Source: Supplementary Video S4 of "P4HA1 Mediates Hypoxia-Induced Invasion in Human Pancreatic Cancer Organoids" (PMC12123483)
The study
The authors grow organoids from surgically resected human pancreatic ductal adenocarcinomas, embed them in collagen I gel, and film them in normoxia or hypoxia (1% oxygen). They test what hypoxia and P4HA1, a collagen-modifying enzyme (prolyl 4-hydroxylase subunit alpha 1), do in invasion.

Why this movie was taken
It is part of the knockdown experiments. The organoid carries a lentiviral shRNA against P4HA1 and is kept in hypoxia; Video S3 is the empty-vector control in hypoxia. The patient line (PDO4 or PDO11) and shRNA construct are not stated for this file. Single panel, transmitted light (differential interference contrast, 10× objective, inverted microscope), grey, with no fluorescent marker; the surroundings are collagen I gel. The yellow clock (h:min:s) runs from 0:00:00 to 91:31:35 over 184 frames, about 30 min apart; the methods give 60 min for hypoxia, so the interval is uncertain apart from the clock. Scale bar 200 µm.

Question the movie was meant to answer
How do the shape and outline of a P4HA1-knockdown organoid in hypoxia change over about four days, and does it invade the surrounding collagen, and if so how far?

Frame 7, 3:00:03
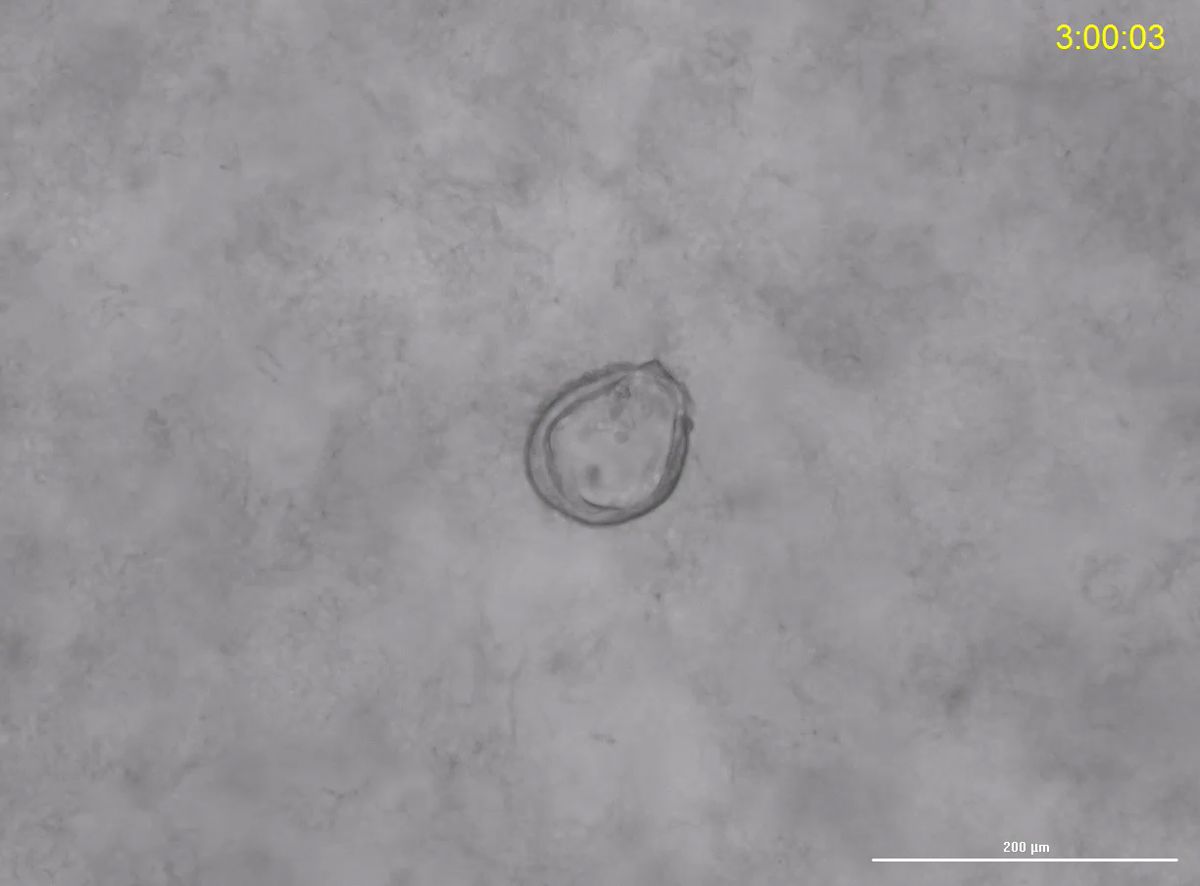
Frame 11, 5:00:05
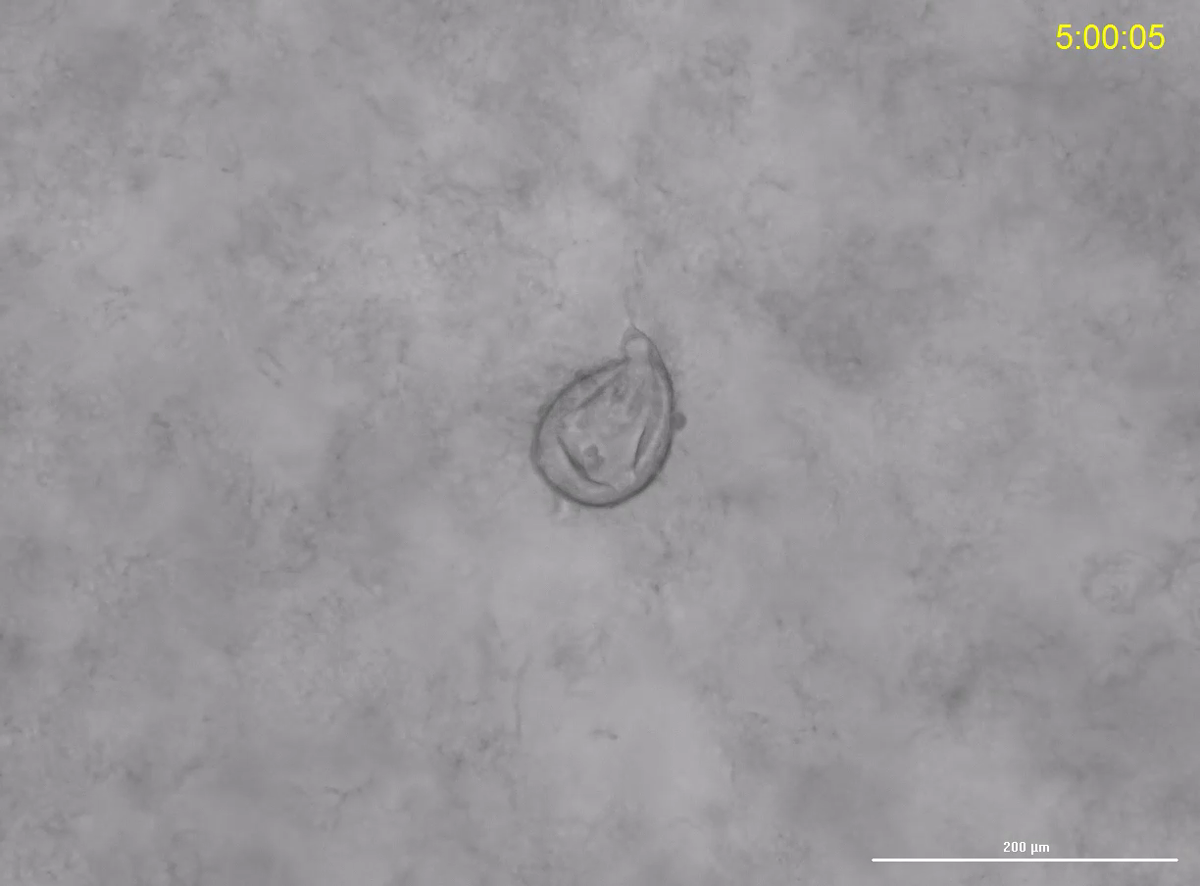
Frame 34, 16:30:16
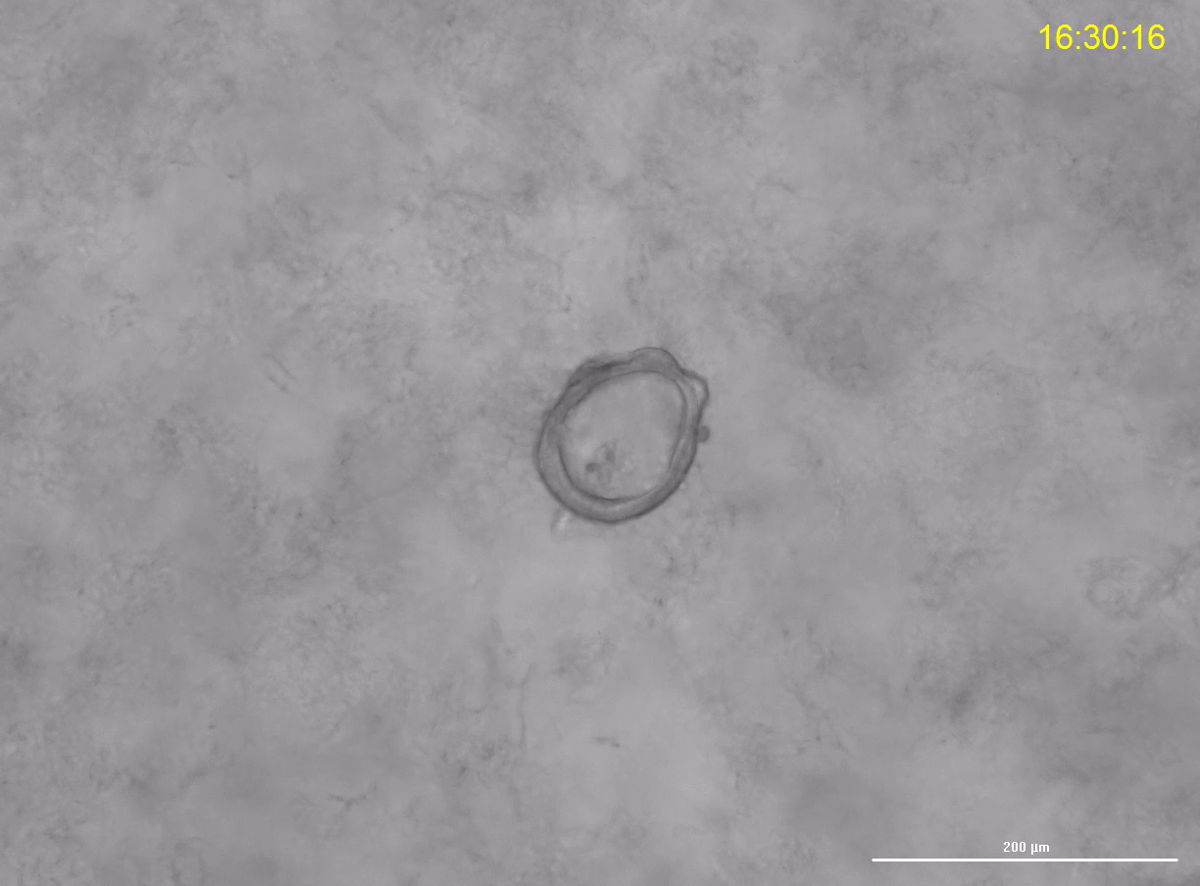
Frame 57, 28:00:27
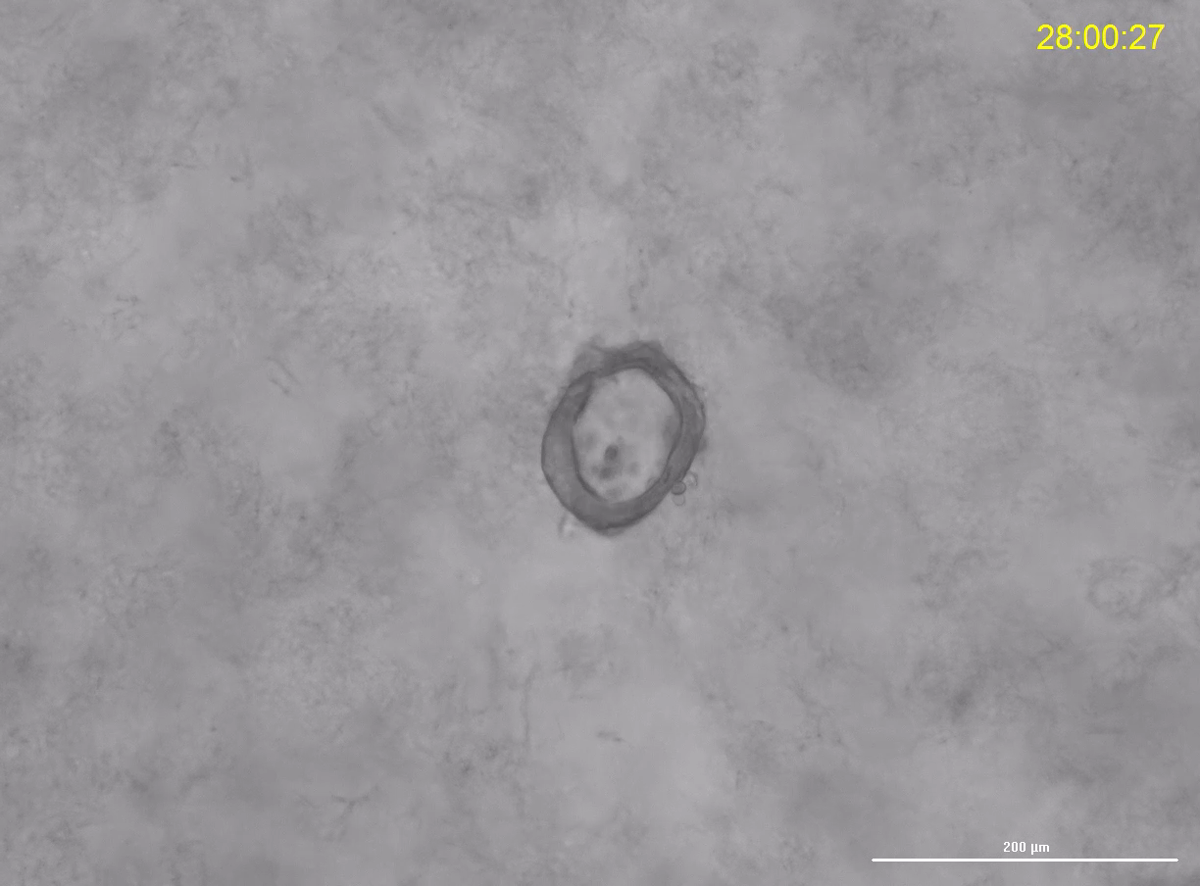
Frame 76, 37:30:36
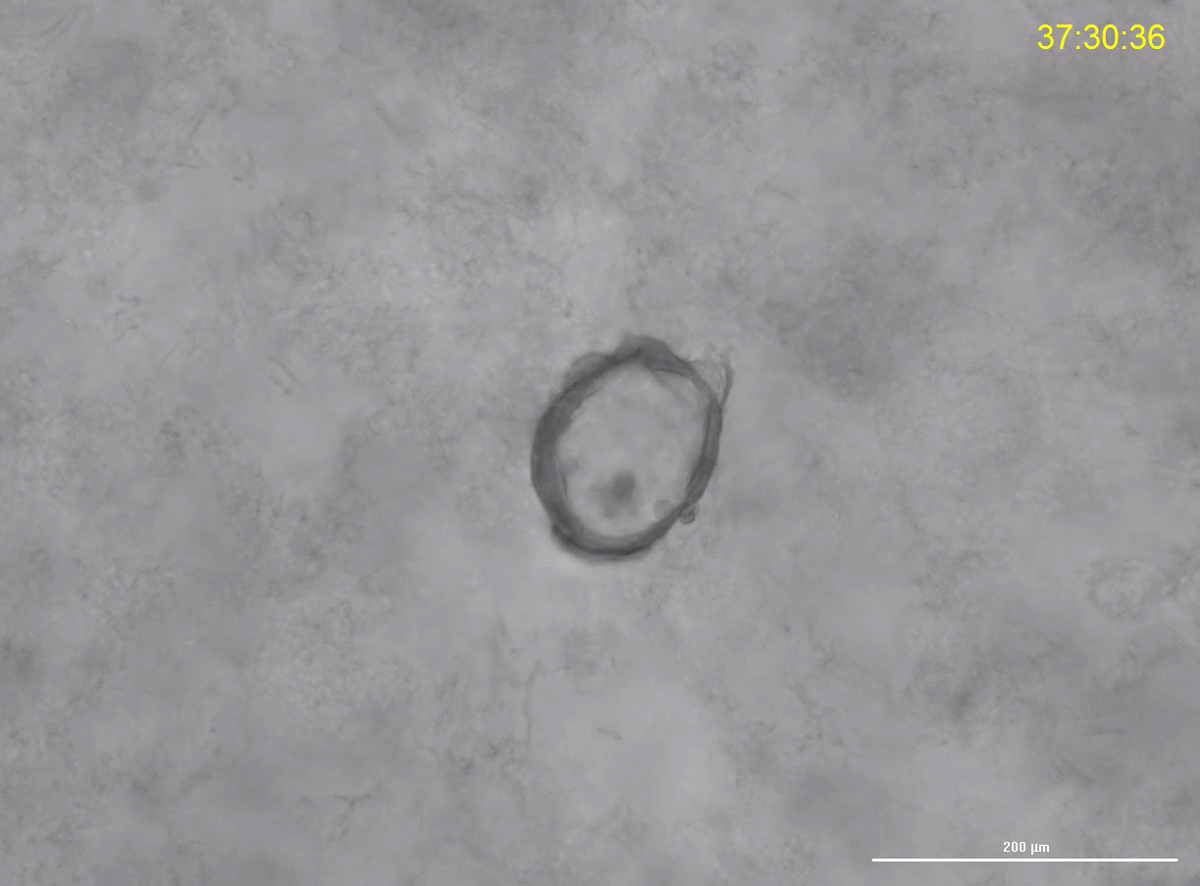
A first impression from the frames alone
The two lasting anchors arise where the earliest failed protrusions had probed. The notes treat the early protrusions as withdrawn and the anchors as new. In the fixed close-ups the sites look the same. The first bud (frames 7-11) leaves a low dome (frames 16-34), and the later upper peak (from about frame 68) forms within roughly 10-15 µm of it. The patch that gives the lasting outgrowth at frames 70-79 had already shown an angular bulge (frames 27-37) and small corners (frames 48, 58, 68) at nearly the same place in the gel. Invasion sites may therefore keep a memory. Either one specific cell keeps trying, or early traction and proteolysis leave a softened or aligned collagen patch that later protrusions reuse. The sites stay put through several collapses and refills, which favours a memory tied to the gel or to a fixed cell over random probing.

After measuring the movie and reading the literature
Two later bulges lie near early bulges
In one tumour organoid, two of three later bulges sit within about a cell's width of bulges seen in its first day, but those early bulges were rarely gone for more than a few hours, so the film does not show that failed attempts leave a memory.

What cannot be answered comes first. Whether a cell, an adhesion or altered collagen holds a protrusion site needs labelled cells or imaged collagen, and this film has neither. The tests that could be run were gel correction, site persistence, comparison with chance, and a look at other movies.

The first reader said that the two lasting anchors arise where early protrusions had failed. Two of three later outgrowths do lie near early ones. After gel correction the upper dome shifts from 70° to 78°, about 9 µm along the wall, and the shoulder that becomes the far corner from 38° to 33-34°, about 5 µm. The third outgrowth, lower left, had only a bright particle there earlier. Of three early sites, the upper-left one was as persistent and reached 28 µm, yet flattened by about frame 80. The upper anchor has itself nearly vanished by frame 184, leaving one prominent anchor of the two named.

The early protrusions were not plainly withdrawn. Peaks above 4 µm are present in 73% and 67% of frames 7-84, with no gap above seven frames, 3.5 hours by the clock. Against continuity, a narrower window gives only 50% for the upper site in frames 31-60, and it looks flat at frames 48-51, so a short loss is possible. By eye, a bud or veil stays out when the body shrinks; that suggests attachment but was not measured.

Chance is not excluded. Two matches of three occur by chance in 3-10% of trials at 8-15 µm tolerance, with sites chosen afterwards. Whole-outline shift tests range from 0.04 to 0.23, and in none was zero shift the best match.

Return to an abandoned site is seen in one of four other movies. In the hypoxic control S3 a site flat for about 7 hours protrudes again (p=0.011), though later S3 comparisons do not match and are poorly segmented. In S6 both lasting corners start afresh. S5 and S8 keep corners, judged by eye.

The source paper's Fig. 4 and Supplementary Fig. S4 show stills and endpoints only. The nearest opened paper, on mouse PDAC organoids, already describes early extension and retraction followed by lasting branches and plastic collagen. What is left as new is one organoid's site positions. I conclude that sites held from the first day are the likeliest reading, at about 0.5, and that the memory claim is not supported.

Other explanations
1. Gel memory after true withdrawal. For: plastic collagen is established; one return in S3. Against: no long empty period in S4, upper-left site failed, lower-left outgrowth had no early probe, S6 corners had none. Untested directly. About 0.15.
2. Cell memory: one protrusive cell keeps trying. For: steady angles. Against: same counter-sites. Wall rotation could not be followed without labels. About 0.1.
3. Chance overlap plus choosing sites afterwards. For: P=0.033-0.105 in the site model, shift tests 0.04-0.23 with best match away from zero. Against: sites stay put through most intermediate frames. About 0.25.
4. Drift, focus or encoding artefact: unlikely. The bulges are plain by eye and stay in place after gel registration.

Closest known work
Nearest opened: PMC9445099, mouse PDAC organoids in collagen, with intermittent extension and retraction of one- to two-cell-wide branches early, persistent extension later, and plastic collagen cages. Same: early back-and-forth before lasting outgrowth. Differs: branched, single-cell-derived; no statement in the passages read on whether early and late sites coincide.
PMC8115695 (opened): mammary organoid branches remodel collagen into a cage that guides further outgrowth; collagen has strain memory. Differs: established branches, with beads and labelled collagen.
PMC10605924 (opened): breast cancer spheroid protrusions extend, retract and pull collagen inward; new extensions follow. Differs: cell line, basement membrane, no site recurrence in the passages read.
PMC11161601 and PMC10104894: seen in search only, not opened.
Left as new: only the gel-corrected positions of early and later bulges on one hollow human PDAC organoid.

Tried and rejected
First segmentation run returned nothing, replaced in a check. A body-centred kymograph failed at frame 85 and merged sites late; replaced by a gel-fixed one to frame 84, though the 120-184 shift test still uses the first one. Near-tile tracking at the upper side followed the organoid and was left out. The 232° band is a particle and was masked. Separating cell from gel memory by wall rotation was not possible without labels. S3 after about frame 100 and several S6 frames are mis-segmented, so their null tests are reported but carry little weight.

